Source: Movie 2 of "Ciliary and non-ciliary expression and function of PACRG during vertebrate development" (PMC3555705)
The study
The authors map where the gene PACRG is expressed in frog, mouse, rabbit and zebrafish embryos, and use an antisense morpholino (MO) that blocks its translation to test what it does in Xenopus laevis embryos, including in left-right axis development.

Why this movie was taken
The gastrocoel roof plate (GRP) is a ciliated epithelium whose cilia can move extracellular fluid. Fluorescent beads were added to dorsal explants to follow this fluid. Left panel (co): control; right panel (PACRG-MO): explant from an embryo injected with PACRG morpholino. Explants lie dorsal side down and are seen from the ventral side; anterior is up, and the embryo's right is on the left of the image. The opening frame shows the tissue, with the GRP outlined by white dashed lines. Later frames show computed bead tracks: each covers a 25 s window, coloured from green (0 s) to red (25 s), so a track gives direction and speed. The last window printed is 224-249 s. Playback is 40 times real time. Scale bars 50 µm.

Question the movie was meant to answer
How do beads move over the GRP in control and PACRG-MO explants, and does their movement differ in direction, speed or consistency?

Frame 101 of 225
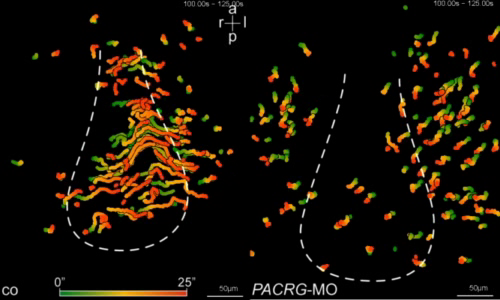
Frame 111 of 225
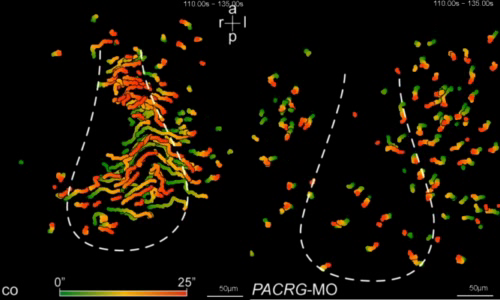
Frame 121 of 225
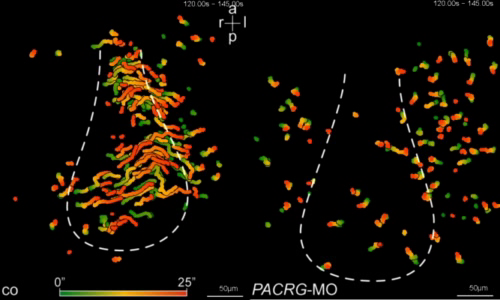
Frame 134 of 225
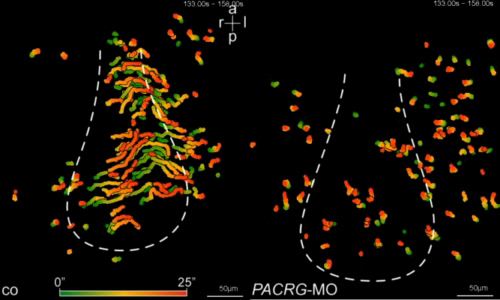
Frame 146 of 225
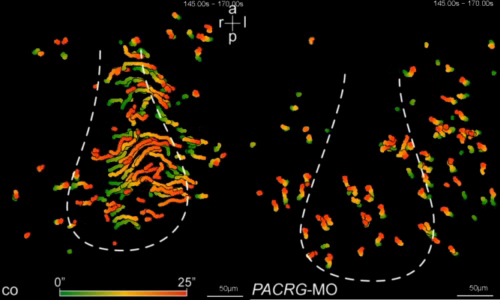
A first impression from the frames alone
A second recurrent loop site lies beneath the arch, in a lens often poor in tracks. Seen: a small loop at frames 101-116, crumpled paths at about 129-141, tight turns at 154-172 and a hook at 199-207 occur within roughly 30 µm of each other. The same region often looks like an empty lens between the arch and the posterior stream (frames 39-58, 172-180, 207-225). The notes mention some of these events singly, but not the shared location. Inference: the arched and flatter streams may separate here and leave a weakly driven or recirculating pocket, set either by a change in cilium tilt or by a raised or recessed patch of cells. Beads could be excluded from it or leave the focal plane there.

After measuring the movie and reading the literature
Bead kinks under the arch: scattered, not a pocket
In the one control frog embryo explant a few beads turn or briefly back up beneath the curved stream, but 43 of 44 tracks there still move leftward at an ordinary rate and similar kinks occur elsewhere on the plate, so no distinct swirling or stagnant pocket is shown.

The tests that would settle this cannot be run: raw beads, several focal heights, a cilium or surface map, and a second control explant are all absent. Everything below is one explant seen through processed tracks.

The reader saw loops recurring beneath the arched stream and suggested a weakly driven or recirculating pocket. Some of the paths are real. The ring near frame 98, however, is two overlapping tracks. At 140-157 a path runs posterior and rightward before resuming leftward, and at 194-204 a track begins with a hook. Further kinks occur at 14-23 and 58-65. A repeated closed orbit is not established.

To test clustering I recovered bead positions each second from newly drawn track ends; directions gave rho 0.83, near the published 0.85. The automatic measures caught two of the three named events and missed the hook. Tortuous tracks make up 5 of 40 in the lens, 47 of 257 over the rest, and 17 of 146 in the rest of the posterior half. Rightward episodes run at 1.85 per 100 steps in the lens and 2.22 in the rest of the posterior half, with wide overlap; 70 of 153 posterior boxes match or exceed the lens.

Some measurements point the other way. The fraction of rightward steps is higher in the lens than in the nearest quiet streams (5.9% versus about 2%, uncorrected p 0.02-0.05). Two rightward legs share a lane 80 s apart, though that place was chosen after looking and the plate-wide recurrence test gives p=0.10. Tracks end slightly more often in the lens and points per area are lower.

The pocket itself fails at the imaged height: 43 of 44 lens tracks have net leftward motion at 1.60 px/s, about 2.2 µm/s, within the range elsewhere. Step speed is above most regions, but that includes sideways motion, so I claim only ordinary transport, not fast transport. The lens is thinner in tracks, never empty; why is not settled.

The cause of the kinks is untested. Rotation close to single cilia is a plausible inference: node modelling describes leftward transport with unpredictable rotation near cilia, and the recovery stroke runs rightward near the surface. Mislinking can also explain some.

The source paper reports overall direction and flow quality only; Figure 6 shows one window and no such site. I score the claimed site 'not real' because it is not distinguished from the rest of the plate, while the individual kinks are partly real. A small fixed irregularity remains possible, at about one in ten.

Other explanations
1. Overlay or mislinking as the main cause, about 17% (shown for the frame 98-116 ring: two tracks). For: the leg at 140-143 runs at 4 px/s, twice the plate median, as a mislink could. Against: the hook at 194-204 and the leg at 58-65 are drawn continuously. Needs raw beads.
2. A fixed cell-scale irregularity (odd cilium tilt or a bump) near (158,172), about 14%. For: bends or reversals at 14-23, 58-65 and 140-147, posterior turning at 102-109; uncorrected p=0.03. Against: place chosen after looking; plate-wide p=0.10; leftward passes at 24-30 and 170-174 in the same lane. No cilium or height map exists.
3. A weakly driven or recirculating pocket as proposed, about 4%. For: fewer points per area, more track ends, more rightward steps than the quiet streams. Against: net leftward speed 1.60 px/s, within the range elsewhere, and 43 of 44 tracks leftward. A pocket above or below the focal plane cannot be tested.

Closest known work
Nearest: PMC6124027 (opened, passages), a mouse-node simulation: local vortical flow only close to motile cilia, and it cites earlier modelling of leftward transport with unpredictable rotation near cilia. Same: irregular turning within leftward transport. Differs: model, mouse, mostly few cilia; our mechanism is untested.
PMC3866868 (opened, passages): the rightward recovery stroke lies nearer the surface; weak local vortical flow in a sparse-cilia node.
PMC3772795 (opened, passages): same frog bead-trail assay, control rho 0.82; no local loops in passages read.
PMC2814853, PMC9639825, PMC5300185 (opened by keyword; no match).
PMC4980428 (title and opening only): whole-vesicle circulation in zebrafish.
Left as new: nothing established; at most a candidate site in one explant.

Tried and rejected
Per-pixel colour-clock gradients: too noisy where tracks touch (rho 0.54), dropped for regional claims. The first tip linker missed the leg at 140-143; thresholds and linking loosened. My own claim that lens beads are faster than their surroundings holds for step speed but not for net leftward speed, so it was withdrawn. Because crowded anterior tracks could inflate the null, I repeated the comparison within the posterior half. No repeated frames in the control panel. Searches for frog-plate vortices gave no direct match.

